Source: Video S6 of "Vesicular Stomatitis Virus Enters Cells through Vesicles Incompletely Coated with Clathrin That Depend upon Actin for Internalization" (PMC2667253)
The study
The authors film single particles of vesicular stomatitis virus (VSV), a bullet-shaped virus of about 180 x 70 nm, on living BSC-1 cells (a mammalian cell line), and test how the clathrin endocytic machinery and its partner proteins behave at the virus compared with pits without virus.

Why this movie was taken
It is part of the set testing whether actin and actin regulators are present at clathrin structures associated with virus. The cell co-expresses tomato-tagged clathrin light chain (tom-LCa, red) and eGFP-tagged beta-actin (green); virus particles carry Alexa Fluor 647 dye (blue). No inhibitor is mentioned for this movie. Left panel: overlay of the three channels. Right panel: the actin channel alone, in grey. The caption says a circle marks the virion of interest in both panels. Spinning disc confocal imaging; the paper's movies of this kind view the bottom cell surface. The printed clock runs from 00:00:00 to 00:09:54 (h:min:s), about 6 s per frame over 100 frames. No scale is given.

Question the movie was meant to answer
Does the actin signal at the position of the virus particle change over time, and if so, when relative to any change in the clathrin and virus signals there?

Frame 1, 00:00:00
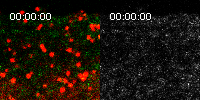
The ventral membrane of this BSC-1 cell is dotted with clathrin assemblies. Tagged light chain marks them as compact spots, some probably single coated pits and the larger or joined ones either neighbouring pits or longer-lived flat plaques, which one frame cannot separate. In a typical pit, adaptors recruit clathrin, the coat grows and curves over roughly a minute, dynamin cuts the neck and the coat is stripped off. VSV uses this route to reach acidic endosomes, where low pH triggers its fusion protein. At about 180 x 70 nm, though, the particle is long for an ordinary coated vesicle, so the membrane may need extra force to close around it. Branched actin polymerising beside the coat could supply that force, and the movie asks whether actin gathers at the virus and at what stage of coat assembly.

At the start, beta-actin forms a faint, grainy layer that fades out at the cell margin, with slightly brighter patches but no strong focus clearly matched to a clathrin spot. Because the tag labels monomers as well as filaments, weak local polymerisation could be hidden in this background. I cannot identify a virus particle or the circle yet, so this frame gives the cell's baseline before any visible virus-associated event.

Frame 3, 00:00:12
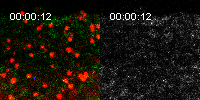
Ordinary clathrin turnover is already under way on this membrane, without any recognisable virus involved. One bright, isolated assembly above the large clathrin cluster is lost within a single 6 s step. The elongated pair nearer the middle of the cell keeps its clathrin through that step, then dims sharply in the next. Losses this abrupt fit pinching off followed by auxilin- and Hsc70-driven uncoating, known from other work to take seconds, although a vesicle moving out of the focal plane would look the same. Meanwhile, several faint spots to the left of that pair and near the margin brighten, probably young coats adding triskelions.

Beta-actin speckles change from frame to frame, and none persists at the sites where clathrin is lost, so any actin burst there was too weak or too brief to detect. A virus-dye spot appears at the cell's right side at 6 s and has largely gone by 12 s, possibly a particle passing by without attaching. The isolated dye pixels elsewhere, including one on the large cluster, are too weak to call virions.

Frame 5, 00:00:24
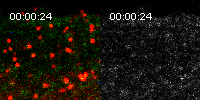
Several coats finish their cycle here while others are still building. Two bright assemblies in the lower left part of the cell lose some clathrin by 18 s and nearly all of it by 24 s, and the round spot beside the elongated assembly near the cell's middle vanishes in the second step. Partial then near-complete loss over about 12 s fits uncoating after scission, though departure from the focal plane remains possible. Higher on the left, a weak, diffuse patch resolves into two distinct spots, probably neighbouring young pits gaining triskelions.

Beta-actin flares for one frame away from any clear coat at 18 s, then at the large clathrin cluster at 24 s; neither yet counts as sustained assembly. Virus dye sits at the same place at the right edge of the field at 18 and 24 s, so my "passing by" reading may have been premature: a particle could be lingering there, though no clathrin coat is evident with it.

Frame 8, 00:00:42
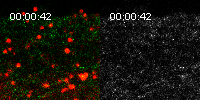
Coats across the middle of the cell finish one after another, not together, as expected if each pit runs its own timer. One assembly goes between 24 and 30 s. Its neighbour to the left keeps its clathrin through 30 s and is gone at 36 s, while a third fades by 36 s to a faint remnant that remains at 42 s, perhaps incomplete uncoating or a new coat starting there. Nearby, a weaker spot toward the margin strengthens, as does one left of and above the large cluster, both probably still adding triskelions.

Beta-actin at that large cluster now deserves more weight than I gave it at 24 s: a bright patch recurs there through 42 s while the clathrin stays. Filaments may be associated with a long-lived plaque, as reported in other work, though the patch fluctuates. No lasting actin focus marks the coats that vanish.

Virus dye lingers at the right edge, brightest at 36 s and faint at 42 s, supporting a loosely held particle without an evident coat.

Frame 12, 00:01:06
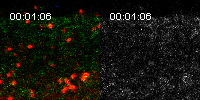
The large clathrin cluster sheds part of its lattice here. Its left lobe bulges at 48 s, stands apart as a separate spot at 54 s and is gone at 60 s, leaving a narrower remnant. That could be a pit budding from a plaque's edge, or an independent neighbouring pit finishing its cycle. Beta-actin at the cluster is bright at 48 s, weak during separation and bright again at 66 s, so it does not clearly peak with the departure.

Single pits keep turning over. The bright assembly in mid-cell and the two to the right of the cluster lose their clathrin mostly between 48 and 54 s. The spot just above the cluster builds until 54 s, with brief actin overlap, and vanishes between 60 and 66 s. A new coat on the left grows from faint to bright within about 12 s.

Virus dye persists at the right edge through 60 s and is essentially absent at 66 s, without a clear coat. Dye outside the cell at 54 s probably belongs to a free particle.

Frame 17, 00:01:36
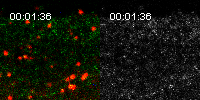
Clathrin coats keep cycling independently here, and a new patch of initiation opens on the left of the cell. The bright coat above that patch is gone at 72 s, and another just below it collapses between 72 and 78 s. Between their former sites, faint spots seen at 72 s strengthen into a short row, with two bright assemblies by 90 s, probably young pits gaining triskelions. The mid-cell coat fades more slowly, from 78 s until it is lost at 90 s, while a weaker neighbour persists. Above the large cluster, a faint coat matures by 78 s and holds its clathrin.

Beta-actin recurs at the joined clathrin assembly below and left of the large cluster (72, 90 and 96 s), again favouring longer-lived structures. The departing coats show no sustained actin.

Virus dye reappears at the right edge at 78 s and lies slightly farther inward by 96 s, fitting a particle moving over the surface, though its identity with the earlier one is unproven. It still has no clear coat.

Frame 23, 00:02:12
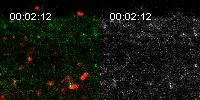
A virus particle now appears to be held in place. Dye near the cell's right side changes little in position from 108 to 132 s, after the inward shift, and fades somewhat by the end. This fits binding to a surface receptor, but no coat forms under it and no actin focus sits on it, so this would still be before clathrin recruitment.

Ordinary pits keep cycling. The coat above the large elongated cluster holds clathrin until 108 s and is gone at 114 s; a faint assembly near that site at 120 s strengthens by 132 s, suggesting reuse of a favourable site. In the left row, two young coats fill by 114 s, as I suspected. The upper one collapses between 126 and 132 s while the lower persists. A fresh scatter of faint spots opens above them.

Beta-actin returns to the persistent joined assembly, sharply at its left edge by 132 s, but remains intermittent. Other flares, toward the right, lack clear coats.

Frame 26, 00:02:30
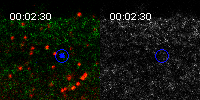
A bright VSV particle has now landed on the cell and is still moving over the surface. It is absent at 138 s, appears inside the circle at 144 s, and shifts toward the right and the cell margin by 150 s. A clathrin spot beside it stays where it was, so the virus moves away from that coat instead of being captured by it. Loose receptor contacts probably allow this drift. Neither clathrin nor beta-actin is concentrated under the particle, giving a pre-recruitment baseline. The far weaker dye I called a held particle at 132 s now looks doubtful as a virion.

Around it, the persistent lower coat in the left row collapses by 138 s, while two faint neighbours sharpen into distinct spots. A new coat left of the virus fills within about 12 s. The joined assembly stretches by 144 s and resolves into separate spots by 150 s, consistent with a cluster of pits or a fragmenting plaque; its sharp actin focus is already gone at 138 s.

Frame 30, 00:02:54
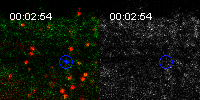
The VSV particle is still exploring the cell surface, and its movement looks diffusive. It moves toward the margin by 156 s, back by 162 s and farther inward by 168 s, so the outward drift I described at 150 s was not a lasting direction. The last step, to 174 s, is much shorter. More receptor contacts may be slowing it, but one small step could be chance. Faint clathrin just beneath the particle at 174 s is no stronger than background, and beta-actin there stays at its local level, so recruitment has not clearly begun.

The coat that the virus skirts at 156 s has largely gone by 162 s while the particle stays on the surface, so that pit finished without it. The coat farther left is lost by 168 s, whereas a faint one on the margin side of the virus fills steadily through 174 s. The large elongated cluster resolves into two spots, favouring adjoining pits or a dividing plaque. A beta-actin flare far from the virus at 156 s is brief.

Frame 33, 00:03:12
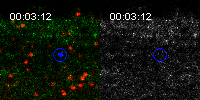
The VSV particle is still mobile and still not engaged with the clathrin machinery. It moves obliquely toward the margin until 186 s, then turns inward and left by 192 s. Its steps are shorter than the first ones after landing, so weak receptor contacts may be dragging on it, but it has not stopped. The faint clathrin beneath it at 174 s stays roughly where it was as the virus leaves, so that was not recruitment by this particle. Beta-actin under it remains at background.

The coat beside the virus on its margin side stays full through 186 s, then dims by 192 s without capturing it. Coats farther right empty at different times, and the upper spot of the left pair collapses by 180 s while its partner persists. Next to the elongated cluster, two new coats fill by 192 s. Beta-actin flares on that cluster's lower lobe at 180 s and is gone at 186 s, while the clathrin remains. So the flare did not accompany coat loss.

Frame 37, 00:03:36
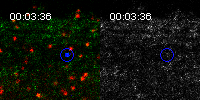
The VSV particle pauses on the membrane, then slips free before any coat catches it. It barely moves between 192 and 210 s, with only a small excursion, then jumps toward the right in one step by 216 s. A transient hold by receptors or by the membrane skeleton, followed by release, would explain this, so slowing alone did not commit the virus to entry. Clathrin does not collect beneath it during the pause, and beta-actin there stays within background flicker.

The jump brings it beside a clathrin spot that was nearly empty at 198 s and refilled by 210 s, probably a new coat at a reused site. The two signals adjoin without overlapping, so capture is not yet shown.

Elsewhere, a coat farther right fills by 210 s as its neighbour empties by 216 s, and one of the new coats beside the elongated cluster is gone by 210 s. The cluster itself persists. A beta-actin flare above the virus at 198 s has no coat and is brief.

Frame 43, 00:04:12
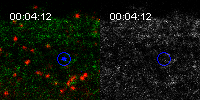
The VSV particle stays in a small patch of membrane without being captured. It backs away from the neighbouring coat by 222 s, then shifts back and forth with little net travel through 252 s. Loose receptor tethering or corralling by the membrane skeleton could confine it like this. The neighbouring coat dims and is gone by 240 s while the virus remains, so the contact at 216 s was a near miss. Clathrin is only faint beside the particle, with no growing coat under it, and beta-actin there shows only flicker.

Elsewhere, a left-side coat fills within about 12 s and holds, while one at the lower left and one right of the virus are lost by 234 s. Below the virus, a large irregular clathrin body appears within one step at 246 s, and by 252 s an elongated assembly lies up and to the right of that site. This is too fast for an ordinary pit to grow; probably a clathrin-bearing endosome or Golgi-derived carrier entered the focal plane and moved.

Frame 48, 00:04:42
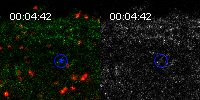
The VSV particle remains confined through 276 s, then takes a longer step inward and to the left by 282 s, so its holding patch was temporary. A faint clathrin spot just inward of the virus keeps its position throughout and does not follow the step. It may be a young or stalled pit, but it is still not a coat under the particle. Beta-actin at the virus shows only isolated flicker.

The clearest actin event lies away from the virus, near the cell margin on the right. Beta-actin gathers at a small clathrin spot from about 258 to 270 s, and both signals are gone at 276 s. This is the first sustained focus I have seen at a departing coat, consistent with actin acting late at some pits, though one coincidence cannot show that.

Single coats left of the virus are lost by 270 and 276 s, while two fill on its margin side. A left-side clathrin body brightens, splits and regroups within single steps, probably a moving carrier or endosome.

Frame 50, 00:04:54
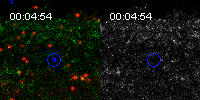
The VSV particle slides along the membrane roughly parallel to the cell margin and is still uncaptured. It takes a long leftward step by 288 s and a shorter one by 294 s, leaving behind the faint clathrin spot that had been beside it. That spot keeps its position, so it was an independent pit. No clathrin gathers under the virus, and the lone beta-actin speck beside it at 282 s is gone at 288 s, so the particle remains in a weakly bound, searching state.

Left of the virus, two faint coats brighten together, probably adding triskelions, while the strong coat below them dims by 288 s and is essentially gone at 294 s. A single coat on the margin side of the virus also fills.

Beta-actin is more persistent elsewhere. A patch adjoins a left-side clathrin assembly in all three frames as that assembly becomes more compact, and another overlaps the large elongated cluster at 288 and 294 s. The clathrin remains at both, again linking actin to larger or longer-lived structures rather than to this virus.

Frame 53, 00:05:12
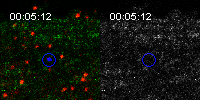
The VSV particle is still testing the membrane without being held. It slides inward and to the left by 300 s, coming close to a faint clathrin spot, then backs toward the margin by 306 s. Its last step, to 312 s, is short, but similar pauses earlier did not lead to capture. The faint spot keeps its place, and a trace of clathrin at the particle's edge at 312 s is barely above background. Beta-actin beneath it stays at background throughout.

The faint pit the virus left behind fades to background by 306 s. A different, new coat fills nearby, close to where the particle had just passed, from faint at 288 s to bright by 312 s, so it grows without holding the virus.

The left body of the elongated cluster loses most of its clathrin by 300 s and the rest by 312 s. Beta-actin at that body was no higher just before this loss than it had been over the preceding half minute, so the overlap I noted at 288 and 294 s does not mark an actin burst at departure. Several left-side coats empty by 312 s without sustained actin, while one at the lower left fills.

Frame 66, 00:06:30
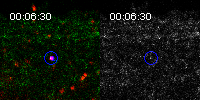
The cell has captured the VSV particle: a clathrin coat is now assembling at the virus itself. The particle stops wandering by 318 s, and a small clathrin signal is already detectable on its left side in that frame. It strengthens steeply to 342 s, overlaps most of the dye by 354 to 366 s and stays strong through 390 s. The coat and its adaptors are probably anchoring the particle. The trace of clathrin at 312 s may have been the start of this coat. Growth beside a settled virus favours a new coat forming there over drift into a finished pit, as described for VSV in other work (PMC2947997). The start at one side also fits the partial dome reported at one end of the virion.

Beta-actin stays at the local level while most of this clathrin accumulates. From 372 to 390 s it averages nearly twice the surroundings in a row of four frames, after the clathrin has levelled off. Ordinary coats also carry a faint actin-channel signal in step with their clathrin, so some dye spill-over is possible, but this rise does not follow clathrin and is probably late polymerisation beginning.

Ordinary coats turn over faster: the bright ones right of and above the virus are gone by 324 s. The faint one just inward lasts until 348 s and is nearly gone by 366 s.

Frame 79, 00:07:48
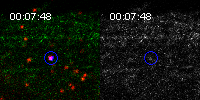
The cell holds VSV in a mature clathrin coat that has not yet let go, and actin is now gathering there. Clathrin stays strong over the dye from 390 to 468 s, with only a slight further gain, and the particle barely moves. Counting from 318 s, this coat has lasted about 150 s, well beyond the 44 s average reported for ordinary pits in these cells (PMC2947997). In that work the coat stalls as a partial dome at one end of the long particle. Such a stall probably explains the wait here, although a pit already closed but not yet uncoated cannot be excluded.

Beta-actin is above the surroundings at the coat in every frame from 402 to 468 s, averaging a little over twice the local level, with peaks above threefold at 426 and 462 s. Single frames flicker, but the persistence at one site sets it apart from background. Because clathrin had already levelled off, the gain is probably filament assembly beside the stalled coat, not simply more coat.

Beside the virus, a small clathrin spot brightens at 444 s and is gone by 468 s without the virus coat following. The coat on the margin side is lost by 432 s, while new ones fill on the left.

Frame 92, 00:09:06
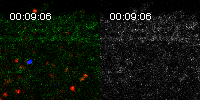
The cell has probably internalised VSV and stripped its coat. Clathrin is still strong over the dye at 480 s, clearly reduced at 486 s, nearly gone at 492 s and absent at 498 s. After nearly 170 s of assembly and holding, a loss this abrupt fits scission followed by auxilin- and Hsc70-driven uncoating. The virus keeps its dye and stays in place while the clathrin falls. It then jumps by 498 s, farther in one step than it ever moved before capture. It travels on roughly parallel to the margin until about 516 s, then stays nearly still through 546 s. That fits an uncoated vesicle released from the anchored pit; failed coat disassembly with the virus sliding on the surface is less likely but not excluded, since scission itself is not visible.

Beta-actin is strong at the virus coat at 480 s, the last frame before clathrin falls, then drops at 486 and 492 s as the coat goes and is at background by 498 s. The signal therefore spans the full, waiting coat and ends with its loss, a timing that suggests late polymerisation helping membrane closure or release. No actin trail accompanies the moving virus, so motor transport or diffusion is likelier than comet propulsion.

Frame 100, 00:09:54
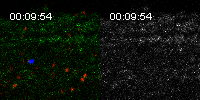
The cell now holds the VSV particle almost still without a clathrin coat, probably in a vesicle or early endosome tethered near the ventral cortex. From 546 to 594 s the dye stays compact and shifts only slightly. Before capture, the uncoated particle wandered over the surface, so this stillness favours internalisation, though a pause on the membrane is not excluded. No coat rebuilds, with only stray clathrin pixels at the dye, and beta-actin there is no higher than in the same patch of cortex before the vesicle arrived. The stronger actin signal was therefore confined to the period when the virus sat in its full coat and to the loss of that coat. Dye alone cannot report acidification or fusion.

Ordinary pits keep cycling: a coat just margin-side of the virus strengthens by 564 s and is gone by 576 s, while a bright one at the cell margin fades after 564 s. The paired assembly farther right persists throughout, more like a plaque or adjoining long-lived pits. Beta-actin lies mainly in a band parallel to the margin, probably cortical filaments unrelated to entry.

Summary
BSC-1 cells continually build and dismantle clathrin coats on the ventral membrane, and VSV enters through one of them. Ordinary coats filled and emptied independently throughout, many losing clathrin within 6–12 s, as expected for scission and uncoating. The marked VSV particle appeared at 144 s and wandered, probably on weak receptor contacts. It paused at 192–210 s and passed several coats without capture. It stopped by 318 s, when clathrin first appeared at its side. Clathrin rose steeply to 342 s, overlapped most of the dye by about 360 s and stayed strong to 480 s. From first clathrin to loss is nearly 170 s, long for an ordinary pit and consistent with a coat that cannot fully enclose an elongated cargo; other work finds a partial dome at one end of VSV (PMC2947997). Beta-actin rose at the virus only after clathrin had levelled off, from about 372 s, and was strongest from about 408 to 480 s. Clathrin fell at 486 s, was nearly gone at 492 s and absent at 498 s. The dye jumped away by 498 s and settled without a coat through 594 s, probably inside a vesicle, although scission itself was not visible.

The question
Yes. Beta-actin at the particle stayed at the local level while VSV wandered and while most clathrin accumulated (318–366 s). It was raised from about 372 s, averaged roughly twice the surroundings from 408 to 480 s with peaks at 426, 462 and 480 s, dropped at 486–492 s together with clathrin, and was at background at 498 s, when the virus moved off. Averaged over 408–480 s, no comparable site in the same part of the cell was as bright. Clathrin was nearly constant during the rise, so the gain is not explained by clathrin signal leaking into the actin channel. The order suggests actin assembly at the full, stalled coat, ending with closure or release. In companion recordings from the same study, Arp3 and cortactin also rise at the virus late, under a full coat, and fall with clathrin loss. Single frames are noisy, this is one particle, and there is no inhibitor here, so the movie does not show that actin is required.

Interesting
1. VSV skirted several coats uncaptured, yet clathrin later grew at the settled particle, beginning on one side. Capture of VSV in a structure that starts close to the virion is described elsewhere (PMC2947997). I am moderately confident of the sequence but not of whether virus or chance set the site. Tracking many virions with labelled AP-2, against randomised positions, would test whether virus promotes initiation.

2. The actin channel was also brighter at larger clathrin assemblies, about twice the signal of single coats early in the movie. At single coats the faint signal rose and fell in step with clathrin, with no separate late burst on average, so some spill-over from the clathrin label is possible. Actin may still help plaques divide or release pits, but confidence is low: one body of the elongated cluster left at 300–312 s without an actin rise. Labelled Arp2/3 or cortactin, with latrunculin or CK-666, could test this.

3. After coat loss the virus jumped farther in one step than at any time before capture, moved roughly parallel to the margin until about 516 s, then nearly stopped, without an actin trail. The vesicle may travel briefly by motors or diffusion and then tether to an early endosome. Confidence in the movement is high, in its mechanism low. Rab5 and microtubule labels, nocodazole, and a pH-sensitive dye on the virus would distinguish these and confirm internalisation.

